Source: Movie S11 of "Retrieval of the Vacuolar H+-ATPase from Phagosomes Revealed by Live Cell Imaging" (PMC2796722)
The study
The authors film living Dictyostelium discoideum amoebae that have eaten whole yeast, and follow the proton pump V-ATPase on the membranes of phagosomes and other compartments.

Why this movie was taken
It follows a phagosome holding a budded yeast, in cells mixed about 5 h earlier with living yeast coated with FITC. Green is two signals that cannot be told apart by colour: VatM-GFP, a transmembrane V-ATPase subunit, and FITC on the yeast surface, which is dim in acid and brighter nearer neutral pH. The surrounding buffer is less acidic than an acidic phagosome. Red is DdmCherry-LimEΔ, which labels filamentous actin; overlap looks yellow. Cells lie under a thin agarose layer. Single panel, spinning-disk-type confocal (Perkin-Elmer Ultra View), one image every 0.5 or 1 s (which one is not stated for this movie); 202 frames. No clock or scale bar is visible in the frames checked.

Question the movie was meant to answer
What happens over time to the yeast-containing phagosome and its surroundings, where are V-ATPase and actin, and does the yeast's brightness change?

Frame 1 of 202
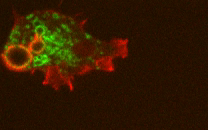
A Dictyostelium amoeba holds a budded yeast, mother and smaller bud, at the edge of the cell away from its broadest actin-rich protrusions. After uptake, Dictyostelium phagosomes normally gain V-ATPase and acidify within 2-3 minutes, keep the pump for about 45 minutes, then have it retrieved with help from WASH-driven actin and become less acidic before exocytosis (PMC5900056). The movie asks where this phagosome sits on that path, using VatM-GFP for the pump, LimEΔ for F-actin and FITC on the yeast as a rough pH reporter.

F-actin now encloses both mother and bud, thickest on the mother's outward side. A thinner VatM/FITC rim lies within that coat; it could be pump on the membrane, FITC on the yeast wall, or both. The brightest VatM-GFP instead marks clustered vesicles and tubules beside the phagosome, probably endosomes and contractile vacuole membranes, while a small ring above the bud carries VatM with little actin. The vesicle-free round area is probably the nucleus. Actin-filled protrusions show that the cell is motile. The coat would fit a late phagosome, but it does not report pH or pump content, so an acidic phagosome, or even recent uptake, remains possible from a single frame.

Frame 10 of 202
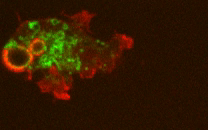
The phagosome keeps its actin coat around both mother and bud through these few seconds, which argues against a cup still closing, though the interval is too short to decide. The coat is being remodelled locally: a tuft of F-actin linking the bud to the small VatM ring fades within the first few frames, while the ring moves away toward the cell margin. Actin may have pushed this vesicle off the phagosome, as in WASH-driven pump retrieval, but no budding is visible and it may simply have been a neighbour.

On the mother, actin stays thickest on the outward and lower faces and thins most on the upper flank, between the mother and the cell margin, where a row of VatM vesicles lies. Less F-actin there probably leaves room for organelles to approach. The rim shows no clear FITC brightening, so there is no sign yet of contact with the buffer.

Elsewhere, Arp2/3-type actin assembly probably drives the new protrusion and the broadening one, into which a little VatM signal begins to enter.

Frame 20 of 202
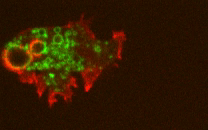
The amoeba keeps its phagosome in place while reorganizing its cortex. Actin remains strong on the mother's outward and lower faces, but an actin-poor gap now occupies the upper flank of the mother, where LimE signal is less than half of that on the outward face. The coat is therefore long-lived yet incomplete, unlike the continuously remodelled protrusions. The FITC/VatM rim does not clearly brighten, and neither yeast part moves outward, so there is no sign of release.

VatM vesicles press against the cell-facing side of the bud, where actin is thinner. They could be delivering pump, receiving it, or simply crowding there; no fusion or budding is resolved.

In the side protrusion, an actin patch at the base fades by about frame 17 as VatM vesicles stream in past it. Probably the loss of dense actin, which tends to exclude organelles, opened the way. The protrusion's front splits into lobes around a concave edge, new actin-rich extensions grow beside it, including one next to the mother, and the far leading edge thins and draws back slightly. The cell is thus exploring several directions rather than committing to one front.

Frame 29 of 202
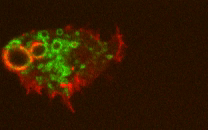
The phagosome stays put, coated except on the mother's actin-poor upper flank, while the vesicles around it redistribute. By about frame 23-25 the VatM vesicles pressed against the bud's cell-facing side have moved off, leaving a thin VatM/FITC rim there with little actin. The rim therefore belongs to the phagosome or yeast rather than to neighbouring vesicles, though pump and FITC remain inseparable. This departure weakens the idea of a lasting docking site, and no transfer of pump was seen. The mother's outward face keeps its thick actin, and with no clear FITC brightening there is still no sign of release.

The vesicle row bordering the side protrusions breaks up, and its VatM membranes push toward their base. Meanwhile the lobes retract or merge, cytoplasm fills the gap beside the neighbouring actin-rich wedge, and its dense actin disperses. Probably the Arp2/3 networks are disassembling as the cortex broadens. A thin actin spike lengthens from one lobe, probably a filopodium, and compact actin patches appear near its base around frames 27-29, of unknown function.

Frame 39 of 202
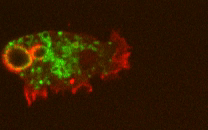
The amoeba is concentrating protrusive actin at the front farthest from the phagosome. The thin actin crescent there widens into a ruffled sheet, and a separate patch below it, visible from about frame 31, joins it. Meanwhile the filopodium-like spike fades and is gone by frame 39, although the lobe beside the mother sharpens, so the cell is not fully committed to one front.

A large VatM ring moves up to the bud by frame 32, then loses its open lumen. A smaller ring at the upper margin shrinks to a bright spot. These are probably contractile vacuole bladders emptying and collapsing, but moving out of focus is possible. VatM membranes again crowd the bud's cell-facing side, so their earlier departure was temporary; no pump transfer is resolved.

The bud's profile shrinks, probably by tilting, and its coat now thins toward these membranes. The mother stays coated except on its upper flank, where actin remains thin. Its inner rim looks slightly more VatM/FITC-rich at frame 39, too little to claim a pH change.

One compact actin patch fades while another brightens around frames 37–39, consistent with short-lived assembly, perhaps on an endosome.

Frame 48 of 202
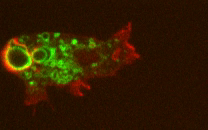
The phagosome has very probably just opened to the buffer. Between frames 42 and 43 the VatM/FITC rim brightens about 1.6-fold around the mother and 1.3-fold around the bud, within one frame interval (at most 1 s), and stays bright, while other VatM membranes show no comparable step. New pump could hardly arrive everywhere so fast, so FITC most likely met a higher pH in a lumen shared by mother and bud. The lumen was therefore still relatively acidic beforehand, which argues against a phagosome already neutralized for normal exocytosis. A pore to the buffer is the simplest cause and matches the step in the study's companion movie of an acidic phagosome (Movie S10), but no pore is resolved, and fusion with a large, less acidic vacuole could look similar.

The membrane separates from the yeast as the pH changes. From frame 43 a space opens on the mother's upper shoulder, just where the actin coat was thin; an actin-lined membrane bounds it, with an actin-rich knob by 47–48. By about 46 a VatM-rich arc also stands off the bud's actin-poor cell-facing side. This arc is probably pump-bearing phagosome membrane, because FITC stays on the yeast wall within it, though a neighbouring compartment cannot be excluded. The lumen has probably swollen where actin gives least support.

Meanwhile, the compact actin patch fades, the protrusion beside the mother loses dense actin and bears thin fibres, and the far front splits into pointed lobes.

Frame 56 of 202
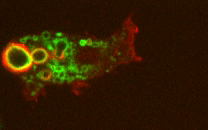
The phagosome tightens around the yeast again and rebuilds its actin coat. The space at the mother's shoulder closes by about frames 51-52 and thick actin fills the formerly thin flank, so that by 53-56 LimE surrounds the mother. The bud's coat, sparse just after the rim brightened, starts to return around 51-52 and nearly doubles by 56. Actin assembly thus follows the apparent opening to the buffer; it may support or squeeze the emptied space shut. Both rims hold the brightness they reached together at frame 43, consistent with continued access to the buffer, while neither yeast part moves outward.

As the crescent by the bud narrows and disappears at 51-54, a VatM vacuole opens just beyond it and enlarges. Actin fills the gap between them from about frame 53, continuous with the bud's coat, and caps the vacuole's near end by 56. Pump-bearing phagosome membrane separating as a vacuole is therefore an attractive reading, and the companion movie of an acidic phagosome (S10) shows a larger vacuole doing this after its yeast brightens. Here no membrane neck or scission is resolved, and an unrelated vacuole could have filled there.

A separate VatM ring gains lopsided actin by frame 51, then loses much of it, perhaps an endosome undergoing similar remodelling. The far front's lobes join into one edge while the side protrusions shrink.

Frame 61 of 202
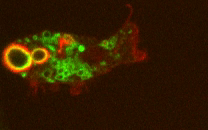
The VatM vacuole beyond the bud loses its open lumen as actin advances along it, away from the phagosome. The actin cap at its bud-facing end becomes a dense block by frame 57, still joined to the bud's coat by a fainter actin bridge to about 58, then lengthens into a column over 58-59 and bends along the vacuole's border. The lumen shifts ahead of the actin and is gone by 61, when actin overlaps the VatM membrane at its far end and actin nearest the starting point fades. Actin is therefore probably assembling on this membrane and pushing or squeezing it away. The bridge favours a membrane that came off the phagosome, perhaps carrying pump, over an ordinary contractile vacuole; still, no membrane connection is resolved.

The bud's coat becomes more actin-rich on all sides while its VatM/FITC rim stays constant, so the change is added actin rather than lost pump or dimmer FITC. The mother's coat is now thick all round. The yeast stays put.

The VatM ring below the bud loses most of its actin by frame 60 but persists, so its actin was transient. The side protrusion beside the mother shrinks, while a filopodium-like spike lengthens at the far front.

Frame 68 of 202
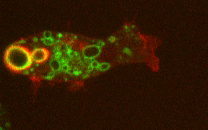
A VatM vacuole swells at the far edge of the actin patch and moves away from the phagosome toward the nucleus. The actin column contracts into a dense mass by frame 62, when a small ring appears at its far side. The ring enlarges markedly by frames 65-66 and then elongates, while the actin spreads and fades but keeps a patch on the trailing side. That arrangement fits actin pushing the vacuole, though the two may only be moving together. If this is the membrane that collapsed earlier, its collapse was not final. The bright VatM body beside it shrinks and disappears by frame 66, perhaps by fusing or leaving focus. Other VatM lumens open below the bud and farther forward, so contractile vacuole filling remains possible alongside pump retrieval.

The phagosome stays coated and its rim stays bright, but actin thins somewhat on the mother's outward face, while the bud keeps thick actin on its cell-facing side. Neither yeast part leaves. The far front advances as its long spike retracts by about frame 65.

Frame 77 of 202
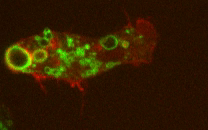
The phagosome is shedding much of its actin coat while the yeast stays in place. The loss is gradual: it has already begun on the mother's outward face, and from about frame 70 it proceeds on the bud, whose LimE signal falls by roughly 40% by 77. It leaves a bright VatM/FITC rim, so there is no sign of re-acidification. The coat that assembled after the rim brightened at 43 is therefore a transient response, lasting some 20-30 frames, rather than a stable shell held until the yeast leaves.

Actin instead flares at nearby VatM compartments. Below the bud, a vacuole loses its open lumen by frame 71; an actin spot appears there, peaks around frames 73–74 and fades by 77. Another vacuole opens above the bud at frames 73–74 and gains an adjacent actin patch by 77. These short pulses fit remodelling of endosomal membranes, but no pump transfer from the phagosome is resolved.

The large vacuole continues past the nucleus toward the front and rounds up. Its trailing actin disperses, then a small patch re-forms behind it, so actin may push intermittently, though cytoplasmic flow could carry it. The front's lobes merge into one rounded sheet.

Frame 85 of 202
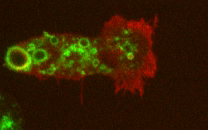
The phagosome has now lost almost all of the actin around its bud, falling steadily through frames 78–81 to leave a VatM/FITC rim, while the mother keeps only thin patches of actin, with a thin margin of cell still outside it through frame 84. Both rims stay bright and the yeast remains in place, consistent with a lumen still open to the buffer but not yet emptied. Actin persists instead beside a vacuole that enlarges above the bud, strengthening around frames 80–82.

The large vacuole near the nucleus shrinks from about frame 80 and loses its lumen by 83-84, leaving diffuse VatM signal. This fits a contractile vacuole discharging and flattening, although a phagosome-derived vacuole collapsing or leaving focus would look similar. Its trailing actin becomes a compact spot, while the small actin-associated ring ahead of it survives as a separate compartment.

The front sprouts new lobes by frame 84, then appears as a broad, actin-rich sheet at frame 85. Arp2/3 assembly probably drives this spreading. But the front, the neighbouring cell, the bud's vacuole and actin patch, and the cover on the mother's outward face all change at once, which suggests a recording gap with a change of plane. Neither recoating nor sudden uncovering of the mother can be timed from this frame.

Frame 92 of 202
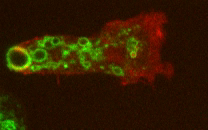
The amoeba's rear now appears to be opening off the yeast. By frame 87 the mother's outward face has neither an actin coat nor LimE-labelled cytoplasm beyond its rim, while F-actin forms arcs on two flanks, strongest on the upper one by 89–92. This geometry fits the edge of the cell drawn back as a cup around the mother, the arcs being its actin-rich lips, although the plane differs from that before 85 and local reassembly is also possible. The bud remains nearly bare of actin and both rims stay bright.

A vacuole near the front probably completes a contractile fill-and-discharge cycle. Its VatM ring widens from frame 85 to a clear lumen at frame 89, then crumples at 90 and becomes a diffuse VatM patch by 91, as expected when a bladder empties and flattens against the plasma membrane. No comparable actin burst surrounds it. The small ring touching it stays round and actin-rich throughout, so it is probably a separate endosome. Near the lower margin, an elongated VatM body opens a lumen by frame 92, probably another bladder filling.

The broad front persists and extends new lobes forward while its lower side protrusion retracts, so its appearance at frame 85 was not a momentary focus flicker.

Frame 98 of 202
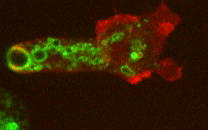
The amoeba redirects actin assembly from one broad front to its sides. Dense F-actin bands build along the upper rear shoulder from about frame 94 and the lower margin from frame 95, while an actin patch at the leading edge enlarges. The edge between the two forward lobes draws back and the lower lobe becomes rounded, so Arp2/3-driven fronts are probably competing again.

Beside the actin-rich endosome, a solid, very bright VatM/FITC body appears abruptly at frame 96 and lies against it by frames 97–98. Because it fills in rather than forming a ring, it may be compacted pump membrane or a compartment containing FITC; arrival from another focal plane is likely, and no fusion is visible. The lower vacuole widens, then becomes angular and narrower by frame 98, perhaps a bladder starting to discharge.

The mother keeps its two flanking actin arcs without extending them into a full coat, and its outward face remains free of actin and cytoplasm. The rim stays bright on the cell-facing side but dims by roughly a fifth on the outward side, which could mean loss of pump-bearing membrane there, FITC bleaching or a small change of plane. The bud remains nearly bare of actin. The mother thus looks partly uncovered, although the yeast itself has not moved.

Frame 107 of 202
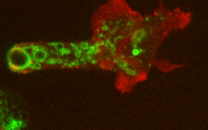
The amoeba turns its lateral actin bands into protrusions: the upper shoulder swells into a broad sheet and the lower band pushes outward, probably by Arp2/3-driven assembly. The upper forward lobe also advances, while the lower one shrivels to a thin point, so it is losing the competition.

The vacuole at the lower margin rounds up again by frame 101, so my suggestion that it was starting to discharge was premature. A second VatM lumen lies beside it by frame 105. Both look like flattened bands at 107, but the nucleus and other vacuoles blur at the same time, so a drifting plane explains this at least as well as bladder emptying.

The actin-rich endosome stays against the bright VatM/FITC body through frame 104. Its actin weakens at 105, and the ring is no longer distinct at 106-107, leaving the bright body. The same drift could account for this; actin disassembly or fusion is not shown.

The mother keeps its two actin arcs, and a VatM-lined space appears at the mother-bud neck, perhaps lifted phagosome membrane or a neighbouring vacuole. With its outward face still bare and the bud still inside the rear, the mother probably lies in a cup of cell that has not yet slid off.

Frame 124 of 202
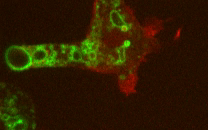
The amoeba appears to commit to its upper-shoulder protrusion, into which VatM vesicles spread, while the upper forward lobe retracts to a spike. A bright actin remnant is left ahead, perhaps the tip of a thin process out of plane. The lower protrusion persists as an actin-rich lobe.

The mother's actin arcs remain until frame 113, then a thin VatM/FITC rim with little actin appears at 114. The nucleus and larger vacuoles sharpen in that single step, after the plane had drifted through 108–113, so this is mostly a refocus rather than rapid coat loss. The refocused plane confirms that the mother's outward face has no actin or cytoplasm beyond its rim, and by about 121 the upper flank is bare as well. The cell is therefore sliding off the mother while the bud stays within the narrow rear. The rim is strong where cell and VatM lie against it and much weaker on the exposed face, where mainly FITC on the wall, perhaps with closely fitting membrane, is expected.

The actin-associated endosome reappears beside the bright body, so it had not fused. They separate by 118: the endosome stays against a large vacuole that crumples at 121 and reopens by 124, perhaps a contractile bladder. The bright body now resolves as a small thick-walled ring, so "solid" was wrong.

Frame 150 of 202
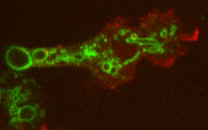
The amoeba abandons the upper-shoulder protrusion, so my claim that it had committed there was wrong. VatM vesicles enter the forward extension by frames 137-141. The shoulder then draws down, and by 146-150 a ragged, actin-rich front spreads beyond the nucleus, while the lower lobe loses its dense actin. The cell stretches and its rear narrows between the yeast, which barely moves, and the advancing front. Arp2/3 assembly probably drives the front and myosin II the narrowing, with the yeast perhaps acting as an anchor.

VatM vacuoles deform with this flow: the large one divides into lobes or neighbouring lumens by 133-137, then extends into long tubules by 146-150, as contractile vacuole membranes can. The actin-associated endosome remains beside it.

The rear keeps slipping off the mother: its lower outward flank also becomes free of LimE-labelled cytoplasm by about 137. Actin gathers on the upper flank from about 133 to 141, then fades, and small patches flicker at the bud; these pulses fit remodelling at the retreating cell edge, not recoating. The mother's rim stays continuous but fades slowly, by about a fifth, probably from FITC bleaching, loss of membrane, or both.

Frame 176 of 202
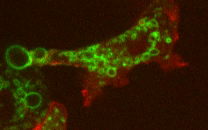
The amoeba continues to draw its body off the yeast. The mother lies beyond the tapered rear, with a thin VatM/FITC rim and almost no visible actin or cytoplasm except where it meets the tail. Only the bud is still held in the tail, and cytoplasm there thins on one flank from about frame 160-176, so the bud is now being uncovered in turn. VatM organelles leave the tail near the bud by frame 176, while F-actin lines its edges from about frame 172, probably as contractile rear cortex.

The withdrawal fits a phagosome that opened to the buffer when both rims brightened at frame 43 and whose opening has since widened into a cup. The actin-associated vacuole that then moved away could have been pump-bearing membrane leaving the phagosome. A closely fitting membrane could still cover the mother, and no pore was resolved.

The long VatM tubules shorten into clustered lumens by frame 159, then membranes line the nucleus's margins by 167–176. The actin-associated endosome persists. The front splits into two lobes by 167, while a side protrusion lengthens toward the rear, so the anchored cell still pulls in competing directions.

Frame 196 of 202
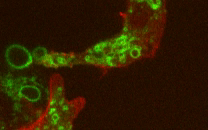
The amoeba is now drawing its tail off the bud as well, so release looks nearly complete. By frame 196, cytoplasm borders mainly the bud's cell-facing side and one flank, while the mother keeps a bright, even rim with no visible actin or cell body around it. That rim is therefore probably mostly FITC on the yeast wall in buffer. The bud's fainter rim could reflect lost VatM membrane, uneven FITC or a slight focus change.

VatM organelles had not left the tail for good: tubules and elongated lumens re-enter by frames 183–189. The tail then pinches into a narrow neck, nearly free of VatM by 193–196, isolating a vesicle-filled bulb against the bud. Actin spots appear near the bud, then along the bulb's edges, fitting a contracting rear held by adhesion.

The competing side protrusions collapse, leaving thin retraction fibres around 186–193, and the nucleus moves away from the yeast. The cell is probably pulling toward one front, now out of view.

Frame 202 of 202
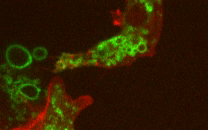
The amoeba has now let go of both yeast parts, completing release. Its tail slides off the bud over frames 196-198, a pointed tip lingers beside the yeast, and by 199 clear space separates them. The gap then widens more slowly, with faint LimEΔ-labelled fibres trailing back toward the yeast by 202, so the last contacts were probably adhesive retraction fibres.

Mother and bud keep continuous rims with no cell around them, and the bud's is now crisper. These rims must therefore be mostly FITC on the yeast wall, with no evidence that pump-bearing membrane was expelled with the yeast. The mother's rim is now only about half as bright as just after the step at frame 43, so the bright phase was not permanent; FITC bleaching and removal of overlying VatM membrane could both contribute, and the fall is too slow and too late to suggest re-acidification.

The tail bulb stays full of VatM membranes and is drawn toward the body; VatM re-enters the neck, so the pinching was not severing the tail. Actin spots along it fit rear contraction, while a small actin-rich protrusion grows beside the nucleus.

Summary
Dictyostelium takes up yeast into a phagosome that V-ATPase acidifies. In the normal pathway the pump is retrieved and pH rises before exocytosis (PMC5900056). This phagosome carried an actin coat at frame 1, with an actin-poor flank from about frame 13, yet its lumen was still relatively acidic: between frames 42 and 43, within one interval (at most 1 s; roughly 21 or 42 s into the movie), the rims brightened together, about 1.6-fold on the mother and 1.3-fold on the bud. Membrane lifted from the yeast on the actin-poor sides at once or within a few frames, then closed in again by 51-54. Only then did actin complete a thick coat, strongest around 53-65, while an actin column drove along a VatM vacuole beside the bud. The coat was shed over 65-85. By 87 the mother's outward face had no cell beyond it, and the rear slid off progressively as competing actin-rich fronts finally stretched the cell away from the nearly stationary yeast. The bud was free by 199 (roughly 99 or 198 s). Release therefore looks like a sudden opening to the buffer, a transient actin response, then slow withdrawal of the cell body.

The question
The movie answers this largely. The yeast's brightness does change: a single step at 43, far larger than any other frame-to-frame change in the rim, most simply FITC in an acidic lumen meeting the buffer. A companion movie (S10), whose caption gives that cause, shows a similar step of about 1.5-fold. The brightness then falls slowly to about half by the end, through bleaching, loss of membrane signal or both. Actin coats the phagosome partly before the step, more fully after it, and is largely gone by 85; plane changes at 85 and 114 blur the mother-rim readings between them. VatM is clear on surrounding vesicles, vacuoles and tubules. On the phagosome it overlaps FITC, but when the membrane lifts off the bud at 46-51 a VatM-rich arc separates from the yeast wall, suggesting that pump was still on phagosome membrane at opening. The pore itself is not resolved, fusion with a less acidic vacuole is not strictly excluded, and how much pump had been retrieved beforehand is unknown.

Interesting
First, actin assembled after the brightening rather than merely outlasting it: LimE around the bud more than doubled between 45 and 60 and the mother's thin flank filled in. The coat may squeeze the swollen space shut or process newly opened membrane. I am confident of the order, not the cause; brief Arp2/3 inhibition, with a membrane-impermeant dye in the buffer to time pore opening, would test it.

Second, as the crescent beside the bud closed, a VatM vacuole opened next to it, joined to the bud's coat by an actin bridge; an actin column advanced along it at 57-61, and a vacuole moved away with trailing actin at 62-77. The larger vacuole of Movie S10 behaves alike, so separation of pump-bearing membrane from the phagosome is likely, though scission is not resolved and the vacuole's later collapse near the front resembles a contractile vacuole. Imaging VatM with dajumin (a contractile vacuole marker) and unlabelled yeast, and comparing WASH-null cells, would distinguish them.

Third, the cell crawled off stationary yeast, leaving thin fibres. Adhesion and rear contraction may complete release. The withdrawal is clear, the mechanism uncertain; myosin II-null cells, adhesion mutants and less sticky surfaces would test it.

